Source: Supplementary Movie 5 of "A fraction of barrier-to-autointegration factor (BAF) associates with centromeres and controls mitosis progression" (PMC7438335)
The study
In cultured Drosophila S2 cells, the authors study BAF, a small chromatin-binding protein of the nuclear envelope, and ask how it relates to the centromere protein CENP-C, the phosphatase PP4 and cell division.

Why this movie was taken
It is one of several live recordings of cells treated with dsRNA to deplete endogenous CENP-C while expressing an RNAi-resistant, GFP-tagged CENP-C that lacks the short motif (FIM) binding the PP4 subunit Falafel. Green is this GFP::CENP-C (centromere protein); red is Nup-107::mRFP, a nuclear pore protein used to label the nuclear envelope. Left panel: transmitted light, projection of three z-planes. Right panel: merged fluorescence, maximum projection of all z-planes. Spinning disc microscope, 40x objective, one stack every 2 min; the printed clock runs from 00:00 to 02:58, read as h:min from the stated interval. No scale bar is given. Several cells are in view; the files do not say which one is meant.

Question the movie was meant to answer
In cells with this altered CENP-C, how do the nuclear envelope marker, the centromere marker and the shape and number of nuclei behave over time?

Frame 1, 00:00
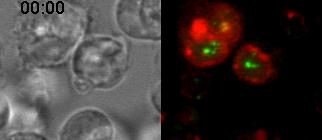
These Drosophila S2 cells carry two reporters. GFP::CENP-C marks centromeres, where CENP-C links centromeric chromatin to the kinetochore, and Nup-107::mRFP reports the nuclear pores that stud the nuclear envelope. In normal division, kinase activity releases most BAF from chromatin, and at mitotic exit phosphatases return it so that one envelope encloses all the chromosomes. In Drosophila, Falafel binding to CENP-C also brings PP4 to centromeres, where it maintains a dephosphorylated BAF pool during mitosis; in other work, losing that pool also disturbed the later, PP2A-dependent BAF recovery and the envelope (PMC9576876). Here the tagged CENP-C lacks the Falafel-binding FIM and endogenous CENP-C is depleted, so the movie asks whether losing this recruitment disturbs the envelope or the shape and number of nuclei.

The mutant CENP-C forms discrete foci, as expected, since it still reaches centromeres (PMC4354016). The large cell holds two sets of foci: a main set inside an oval, Nup-107-bounded region that matches a nucleus in transmitted light, and a weaker set with its own diffuse CENP-C in a second Nup-107-positive lobe, probably a second nucleus. Its intense Nup-107 mass could be an aggregate. In the smaller neighbour, CENP-C forms a tight cluster with a short extension inside a patchy Nup-107 periphery, which fits clustered interphase centromeres or early mitosis.

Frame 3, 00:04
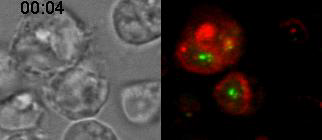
No cell enters or completes division in these four minutes. The smaller cell instead shifts as a whole against its large neighbour, probably by drifting or rolling, since S2 cells attach only loosely. Its CENP-C foci travel with it, staying grouped inside the Nup-107-rich periphery, and the short extension shortens over both steps into a compact cluster. Centromeres commonly cluster in interphase Drosophila nuclei, but rotation would also bring foci closer together in a projection, so this need not be chromosome movement.

In the large cell, the main CENP-C group also looks tighter while remaining in the same nuclear region. A weaker set of CENP-C foci, overlapping Nup-107 signal, persists in the other lobe beside an oval area in transmitted light. This strengthens the case for a second nucleus there, although an overlapping cell remains possible. If one cell holds both, it may have arisen from an earlier faulty division, before the recording.

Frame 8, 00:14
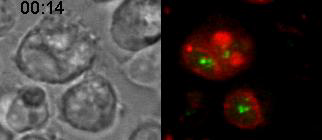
Neither labelled cell enters mitosis in these ten minutes: the CENP-C foci stay grouped within Nup-107-bounded areas, with no chromosome alignment, segregation or furrow. In the smaller cell, the cluster alternates between compact and separated foci, so its earlier tightening was probably a matter of viewing angle, and interphase now fits better than early mitosis.

In the large cell, the weaker CENP-C foci move closer to the main group, while a second dense Nup-107 mass becomes distinct beside them from about 00:06–00:08 and is clearly apart by 00:14. This corrects the earlier overlap: that mass is not simply the envelope around those foci. Rotation of the cell or its contents probably separated them in projection, although some Nup-107 may also have accumulated there. Such masses could be nucleoporin aggregates or stacked pore-containing membranes. The main foci still sit in an oval nucleus visible in transmitted light, and the persistent second set keeps a second nucleus likely.

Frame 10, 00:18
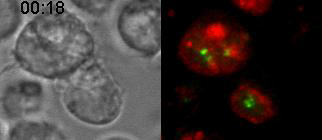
The smaller cell changes shape without dividing. It goes from nearly round to pear-shaped, with its granular cytoplasm drawn toward the large neighbour and a smoother domain at the far end. No paired furrow forms and its CENP-C foci stay in one compact cluster, so this is probably cortical remodelling or a pull at the contact between the cells.

In the large cell, the main CENP-C pair swings from side-by-side to oblique, while the weaker foci come to lie against the second Nup-107 mass again. That mass looks dimmer and less compact by 00:18, which could be movement in depth as easily as dispersal. The oval nucleus and the Nup-107 line along it also fade. Nuclear rotation is the simplest explanation; early envelope loss would need a lasting change and chromosome movement.

One correction: the outer Nup-107 limit runs close to the cell margin in both cells, so much of this signal is probably cytoplasmic, and the darker zone around the main foci is a better guide to the nucleus.

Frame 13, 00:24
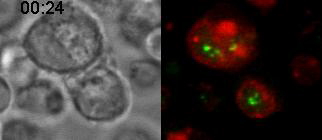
Both labelled cells remain in interphase, with their CENP-C foci inside zones depleted of Nup-107 and neither aligning nor separating into two sets. In the large cell the smooth nuclear area is visible again in transmitted light from 00:20, beside granular cytoplasm. Its earlier fading was therefore a change of orientation or focus, which argues against envelope breakdown. The main CENP-C group spreads from a bright focus with a weaker partner into a short row of about three, probably centromeres separating in projection as the nucleus turns.

The second Nup-107 mass persists, so its dimming at 00:18 was not lasting dispersal. The weaker CENP-C foci shift around it but stay close, perhaps because both belong to one small or misshapen nucleus.

The smaller cell loses its pear shape and is rounder by 00:24, although the transmitted-light focus also changes. Its shape change was thus reversible, fitting cortical remodelling. Without chromosome alignment, this rounding is not evidence of mitotic entry.

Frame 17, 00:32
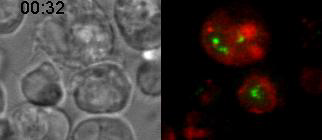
Both labelled cells stay in interphase, and the second set of CENP-C foci in the large cell keeps the features of a second nucleus. Between 00:26 and 00:30 that weaker set leaves one dense Nup-107 mass and comes to lie against the other, where it remains at 00:32. This weakens my suggestion that it shares a small nucleus with the first mass. It carries signal in both channels and maps to granular cytoplasm, so overlap with the mass is likely. Faint diffuse CENP-C surrounds these foci and spreads well beyond them, several times above the cytoplasmic level, as around the main set. A nucleoplasmic pool explains this better than a vesicle or lysosome-like body. The two Nup-107 masses shift around the cell while staying distinct, consistent with cytoplasmic aggregates or stacked pore-containing membranes.

The main CENP-C foci, one bright with weaker partners, keep their order in the smooth nuclear area, so the nucleus appears stable. The large cell's margin becomes ragged with thin extensions, probably membrane ruffling, although focus also shifts. In the smaller cell, clustered CENP-C foci remain inside the Nup-107-depleted nuclear zone.

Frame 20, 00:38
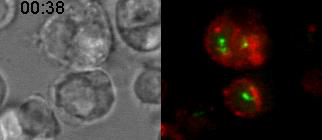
Neither labelled cell shows chromosome segregation or a furrow, but the smaller cell reorganises enough to watch for mitosis. Its several CENP-C foci, still partly spread at 00:34, draw into a short oblique bar by 00:36 and keep that form at 00:38. Over the same two steps, Nup-107 becomes concentrated in an arc on one side of the bar. The cell also shifts beneath its large neighbour, so the simplest explanation is rotation, which would line up clustered interphase centromeres in projection and turn a Nup-107-rich envelope or membrane region edge-on. Early mitotic chromosome gathering is possible, but it would need a lasting bar and loss of the Nup-107-depleted nuclear zone, which is still visible.

In the large cell, the main CENP-C foci keep their order as their row swings upright within the smooth nuclear area, again fitting nuclear rotation. The two Nup-107 masses come closer until they nearly touch. The weaker CENP-C set stays beside them with its faint diffuse CENP-C, so a second nucleus partly overlapped by the masses remains the best reading.

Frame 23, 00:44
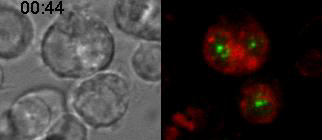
The large cell now looks more like a binucleate interphase cell. By 00:44 its weaker CENP-C focus separates from both dense Nup-107 masses and sits within faint, diffuse CENP-C signal in its own Nup-107-depleted zone, much as the main foci do. The mixed signal seen at 00:32 was therefore probably overlap with a Nup-107 mass. A second nucleus with few visible centromeres fits well, although its origin predates the movie. One Nup-107 mass now lies between the two CENP-C sets, so it is probably cytoplasmic.

In the smaller cell, the CENP-C bar persists but turns more transverse, and a weak separate focus appears beside it at 00:40, then fades. The Nup-107 arc also softens as the cell shifts and looks rounder. A bar this lasting keeps early mitosis possible, but a smooth nuclear area and a darker Nup-107 zone remain, so rotation of clustered interphase centromeres is still sufficient. Neither cell segregates its centromeres.

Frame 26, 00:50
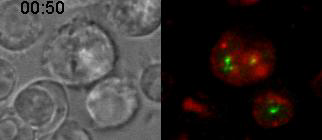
Both labelled cells remain in interphase, and the smaller one now looks less like a cell approaching mitosis. Its CENP-C bar tilts at 00:46–00:48, then shortens into a compact cluster by 00:50, while a smooth, round nuclear area and a Nup-107-depleted zone remain. A metaphase plate would not be expected to collapse this way without segregation, so clustered interphase centromeres turning in projection explain the bar better.

In the large cell, the weaker CENP-C focus stays in its own Nup-107-poor zone through 00:48. By 00:50 dense Nup-107 signal overlaps it, giving mixed signal again. Because the mixing comes and goes, it probably reflects a cytoplasmic mass passing above or below a second nucleus. The main foci keep their row. A dark line between the smooth and granular halves becomes prominent from 00:46; it could be a nuclear edge or membrane fold, but also a boundary between two closely apposed cells, so binucleation is still unproven.

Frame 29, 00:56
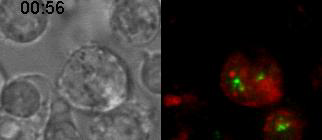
Both labelled cells remain in interphase, and the large one now looks more like a single cell with two nuclei. Its weaker CENP-C focus clears the Nup-107 overlap from 00:52 and lies at the edge of its own Nup-107-poor zone, again suggesting that the mixed signal came from cytoplasm passing over it. The dark line that could have been a boundary between two apposed cells curves at 00:52 and is lost by 00:54, leaving one round outline; this weakens the two-cell reading, though focus also shifts. By 00:56 Nup-107 outlines two lobes, one per CENP-C set, but the cell margin has no matching furrow, so this is not cytokinesis. The dense mass beside the weaker focus broadens into a wedge, through spreading or a change of view.

In the smaller cell, the compact CENP-C cluster lengthens, then loosens into several foci by 00:56 as the cell shifts away. They do not split into two sets, which fits clustered interphase centromeres turning in projection.

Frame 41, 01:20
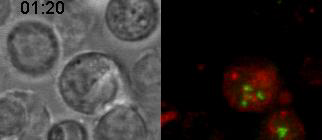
Both labelled cells remain in interphase, but the large cell's two CENP-C sets now look less firmly separated. They approach by 01:00, form an almost continuous arc at 01:04, sit apart at 01:12, then settle into a triangle of three groups at 01:16–01:20. Because the merging reverses within minutes, it probably reflects turning nuclei that overlap in projection, or one lobed nucleus seen from changing angles, rather than nuclear fusion or chromosome gathering for mitosis.

The dense Nup-107 signal is clearly two bodies at the cell edge at 01:04. The larger later looks more diffuse, while the smaller lies beyond the main cell outline by 01:16, near the neighbour, perhaps in a protrusion or shed fragment. The oblique boundary beside a smooth sector returns at 01:16, so its loss at 00:54 was weaker evidence against two apposed cells than I suggested.

The smaller cell's CENP-C forms a bar at 01:00, then compacts again without segregating.

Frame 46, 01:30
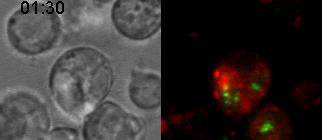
The large cell again looks binucleate and in interphase, while its contents turn. Its triangle of CENP-C groups resolves by 01:22 into a row and a separate cluster. From 01:24 the cluster lies at the edge of an oval, Nup-107-poor zone with a Nup-107-richer rim and faint diffuse CENP-C inside, as expected for a nucleus with its own envelope. By 01:30 an oval outline in transmitted light roughly matches it. This weakens the single lobed nucleus reading, although two apposed cells remain possible. The sets are not anaphase sisters: one spreads into four or five foci while the other stays a single cluster, without prior alignment or steady separation.

The diffuse Nup-107 mass crosses the cell, from the smaller set's side at 01:20 to beyond the row at 01:30, nearly half the cell's width in ten minutes. The refractile cytoplasm moves the same way, so the whole cell or its contents are probably rolling, which would also rearrange the CENP-C sets. In passing, the mass overlaps one end of the row and gives mixed signal there. The compact body at the cell margin persists. The large cell tapers toward its neighbour by 01:28, probably through adhesion, without a furrow.

The smaller cell's CENP-C lengthens into an oblique bar by 01:30 but remains one group, as in its earlier reversible bars.

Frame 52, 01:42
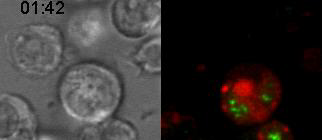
The large cell remains in interphase with two persistent CENP-C sets, which further supports two nuclei. The set of four to six foci stays grouped, while the other remains one main cluster at the edge of its Nup-107-poor zone, with faint diffuse CENP-C beyond it. Their separation barely changes and neither set aligns, so this is not anaphase. The cell loses its tapered contact side by 01:34 and stays nearly round, probably because adhesion or cortical tension relaxed. Rounding can precede mitosis, but the CENP-C sets show no accompanying chromosome movement.

The diffuse Nup-107 mass clears the end of the CENP-C group, so the mixed signal at 01:30 came from overlap. It becomes a compact, rounded body by 01:42, perhaps nucleoporin aggregate or stacked pore membranes gathering, although its width fluctuates and turning could contribute. Two separate marginal bodies persist, one bright and one fainter.

The smaller cell's CENP-C bar becomes an irregular cluster without segregating. That cell then drifts partly out of view, limiting what can be said about its nucleus.

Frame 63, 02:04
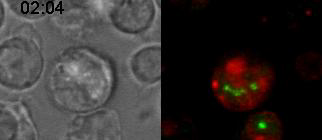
The large cell still shows no division, but its two CENP-C sets draw closer, quickly rather than steadily. They stay well apart through 01:56, with a Nup-107-rich band between them, and the smaller set resolves into two foci at the edge of its Nup-107-poor zone. By 02:00 that pair has compacted and shifted toward the row, and at 02:04 the sets form a broken arc with a clear gap. Turning nuclei overlapping in projection remain the likeliest cause, since a similar arc at 01:04 reversed. The smaller set's dark zone is harder to see from 02:00, but diffuse CENP-C still extends beyond that set at the same level as before and well above the cytoplasm. This suggests its nucleoplasm is still enclosed rather than opening for mitosis.

The Nup-107 mass stays rounded while moving toward the cell edge, so its compaction at 01:42 was not just flicker; this suits a cohesive cytoplasmic aggregate or membrane stack.

The smaller cell returns to view, and its CENP-C tightens into one bright focus within a Nup-107-poor zone, consistent with clustered interphase centromeres.

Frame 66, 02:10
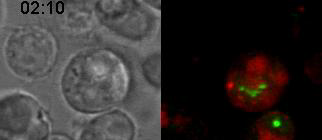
The large cell's two CENP-C sets come together only briefly, and this looks like two interphase nuclei overlapping in projection rather than mitotic entry. At 02:06 a dip still separates the smaller set from the end of the row; only at 02:08 can the two not be resolved; by 02:10 the foci form one shallow V with a dip between the sets again. Neither set compacts toward a plate.

The smaller set's Nup-107-poor zone, faint at 02:04, is no longer distinct, and the oblique boundary in transmitted light fades as the cell keeps a smooth, round outline. Those changes alone could suggest envelope opening. However, diffuse CENP-C stays several times brighter around both sets than in the cytoplasm and does not spread through the cell, so the nucleoplasm probably remains enclosed and Nup-107-rich cytoplasm simply overlies the smaller nucleus. The rounded Nup-107 mass dims by about a quarter and softens at 02:08, then partly recovers, as movement in depth would produce, while a marginal body persists.

The smaller cell's single CENP-C focus stays within a clear Nup-107-depleted nucleus, again indicating interphase.

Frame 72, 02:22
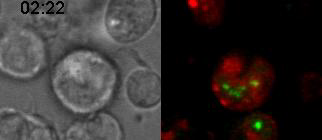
The large cell does not divide, and its two CENP-C sets behave as separate groups. They come apart by 02:12, nearly rejoin in an arc at 02:18–02:20, then part again by 02:22, while each set stays internally grouped. Chromosomes gathering on one spindle would be expected to stay together or progress toward a plate, so this repeated meeting and parting supports two turning interphase nuclei overlapping in projection. The smaller set carries mixed CENP-C and Nup-107 signal, probably from envelope or cytoplasm above or below it.

The rounded Nup-107 mass stays cohesive. It is dimmest at 02:18–02:20 and only slightly brighter at 02:22, still below its 02:04 level, so it may lie deeper or have lost some material, but it does not disperse. A dark cleft then separates it from the lobe holding the smaller set, without a matching furrow in the round cell margin. Two marginal Nup-107 bodies are clear at 02:22, the fainter one brightening beside the other.

The smaller cell's CENP-C cluster lengthens and compacts again within its Nup-107-poor nucleus, remaining in interphase.

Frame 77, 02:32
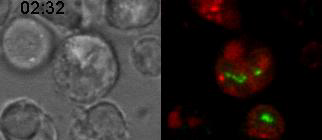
The large cell remains in interphase with its two CENP-C sets apart throughout these ten minutes. The larger set keeps a shallow V of several foci, while the smaller, beyond a Nup-107-rich band, repeatedly resolves into two close foci. Neither set aligns or steadily moves away, so two slowly turning nuclei remain the best fit. The smaller set's mixed signal becomes mostly CENP-C by 02:30, again pointing to overlap with envelope or cytoplasm.

The Nup-107-poor cleft persists beneath a continuous cell outline, so it is probably an internal compartment, perhaps a vacuole, rather than a furrow. From 02:26 the smooth margin turns ragged and granular on one side, probably through cortical ruffling or spreading, although focus also shifts.

A third cell now lies partly in view beyond the large one, with bright, irregular Nup-107 lumps but no detectable CENP-C foci. Dense Nup-107 bodies therefore also form in a cell without visible mutant CENP-C, which suits nucleoporin aggregation or overexpression as their cause.

The smaller cell's compact CENP-C cluster loosens into a short bar without separating, as before.

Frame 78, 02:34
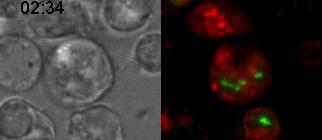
The large cell stays in interphase with two separate CENP-C sets, so this step adds no sign of division. Its larger set keeps the shallow V, but the focus at the end nearer the other set stands more apart and now carries Nup-107 signal too. That probably means envelope or cytoplasm overlaps it as the nucleus turns, since the other foci keep their order. The smaller set draws from an irregular spot into a short bar, a change within its usual fluctuation.

The rounded Nup-107 mass shifts toward the cell edge and the Nup-107-poor cleft beside it looks broader, still under a continuous cell outline, which again fits an internal compartment rather than a furrow. The mass roughly coincides with a bright, refractile patch in transmitted light that shifts with it, suggesting a dense cytoplasmic body such as an aggregate or membrane stack.

The smaller cell keeps one CENP-C cluster within its Nup-107-poor nucleus.

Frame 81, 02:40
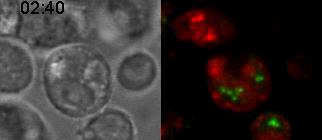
The large cell stays in interphase, and both of its nuclei are now easier to see. By 02:38–02:40 transmitted light, in a changed focus, shows a smooth oval with a rounded inner body, probably a nucleolus, where the larger CENP-C set lies. This argues against envelope breakdown there. The set flattens into a row at 02:36, then spreads into a broader cluster of about five foci, consistent with a turning nucleus.

The smaller CENP-C set stays separate and now sits, with faint diffuse CENP-C, in a small Nup-107-poor oval edged by Nup-107 signal. In transmitted light the same place is an oval lobe bordered by granular, refractile material, so granular cytoplasm probably surrounds or overlies a second nucleus. From 02:36 a second Nup-107-rich patch flanks the cleft on that side. Both patches roughly match refractile cytoplasm, while the cleft matches a smooth area within an intact outline, which fits dense cytoplasm displaced around a vacuole.

The smaller cell's CENP-C remains one cluster.

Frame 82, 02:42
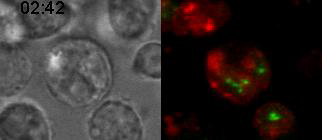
The large cell stays in interphase, and this step mainly strengthens the view that its main nucleus is intact. The rounded inner body, probably a nucleolus, is still visible in the smooth area where the larger CENP-C set lies. That set loosens from a broad cluster into a spread row of about four foci, without alignment or separation into two groups, as a slowly turning nucleus would produce. The smaller set remains apart as one main focus toward the cell margin. It keeps its diffuse CENP-C and its Nup-107-poor oval, although granular cytoplasm still overlies the area in transmitted light, so a second nucleus remains the best reading.

The dark oblique line returns along the main nucleus's border with that granular cytoplasm, while one round outline encloses both sides. It is therefore more probably a nuclear edge or membrane fold than a boundary between two cells. The Nup-107 patches still flank the cleft, with no furrow.

The smaller cell keeps one irregular CENP-C cluster and shows no segregation.

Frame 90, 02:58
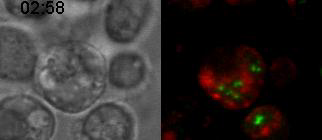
The large cell ends the recording undivided, and the case for two interphase nuclei is now strong. Its smaller CENP-C set opens from one focus into two or three by 02:58, with faint diffuse CENP-C around them in a Nup-107-poor zone edged by Nup-107. At 02:54–02:56 a smooth, rounded area with a distinct border in transmitted light matches this zone, free of the granular cytoplasm that obscured it at 02:40. The larger set draws into a nearly continuous row at 02:44, then spreads into four or five foci without aligning, probably as its nucleus turns.

The Nup-107-poor cleft now overlies dark granules, so clustered vesicles or organelles fit better than one clear vacuole.

The smaller cell keeps one CENP-C cluster, beside a brightening Nup-107 patch, and also remains in interphase.

Since neither of the two CENP-C-labelled cells divided in three hours, the movie supports abnormal nuclear number in one cell but cannot show how it arose, or whether losing the FIM caused it.

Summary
CENP-C marks centromeric chromatin and supports kinetochores. Its FIM binds Falafel and brings PP4 to centromeres, where in Drosophila PP4 maintains a BAF pool during mitosis; losing it also disturbs later envelope reformation (PMC9576876). In this movie, CENP-C lacking the FIM still forms discrete, probably centromeric, foci for three hours.

The large cell already holds two CENP-C sets at 00:00, each with its own diffuse CENP-C, and keeps both to the end. They shift relative to each other, forming a brief arc at 01:04 and lying close from 02:04, unresolved only at 02:08. They are apart at 02:12, nearly rejoin at 02:18–02:20, and part again. Diffuse CENP-C stays confined around the sets throughout, and no plate, anaphase or furrow follows, so turning interphase nuclei fit best. By 02:58 the larger set spreads into four or five foci and the smaller into two or three, in a separate Nup-107-poor zone.

The smaller cell keeps one CENP-C group that alternates between bar and compact focus within a Nup-107-poor nucleus, consistent with interphase.

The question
CENP-C foci persist and rearrange without segregating, and the large cell very probably has two nuclei throughout. The best evidence is at 01:24–01:36 and 02:36–02:58, when the smaller set lies in a Nup-107-rimmed oval containing diffuse CENP-C, matched by an oval in transmitted light at 01:30 and 02:54–02:56. The movie's file description also calls it a cell with two nuclei. The smaller cell appears to have one nucleus. Nup-107 rims are patchy and mixed with cytoplasmic signal, so nuclear shape is hard to judge, but no envelope breakdown is seen.

Because neither cell divides, envelope reassembly and the origin of the extra nucleus are not shown. In a companion recording of the same treatment (Supplementary Movie 4), a cell stays in mitosis for about 80 minutes and ends with three unequal CENP-C masses, a possible route to extra nuclei. In the wild-type CENP-C companion (Movie 1), Nup-107 leaves and then returns around one CENP-C group per daughter. This single pair of cells cannot by itself assign the defect to the FIM.

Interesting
First, the large cell's two sets differ in visible focus number. The larger shows about two or three for the first hour or more and four to six later, the smaller one to three. Interphase S2 cells elsewhere average about four CID (CENP-A) foci (PMC3448598), so the larger set is ordinary and the smaller one low. This could reflect unequal chromosome segregation before the movie, or only different clustering. Confidence is low; chromosome-specific FISH and DNA content per nucleus would test it.

Second, dense Nup-107 bodies persist in the large cell, and one keeps its cohesion while moving and coincides with refractile cytoplasm at 02:34. A third cell that enters at about 02:22 has bright Nup-107 lumps without detectable GFP::CENP-C, so visible mutant CENP-C is not required. They could be nucleoporin aggregates, perhaps from overexpression, or stacked pore membranes, which RFP::Nup107 labels in fly embryos (PMC4967450). Their persistence is fairly certain, their identity is not; electron microscopy and membrane markers would help.

Third, the CENP-C sets approach and part within minutes. Between 01:20 and 01:30 the large Nup-107 mass and refractile cytoplasm cross nearly half the cell's width together, so the whole cell or its contents probably roll. Confidence is fairly high that apparent joining is projection; three-dimensional tracking with a DNA marker, with and without microtubule depolymerisation, would separate cell rolling from nuclear turning.

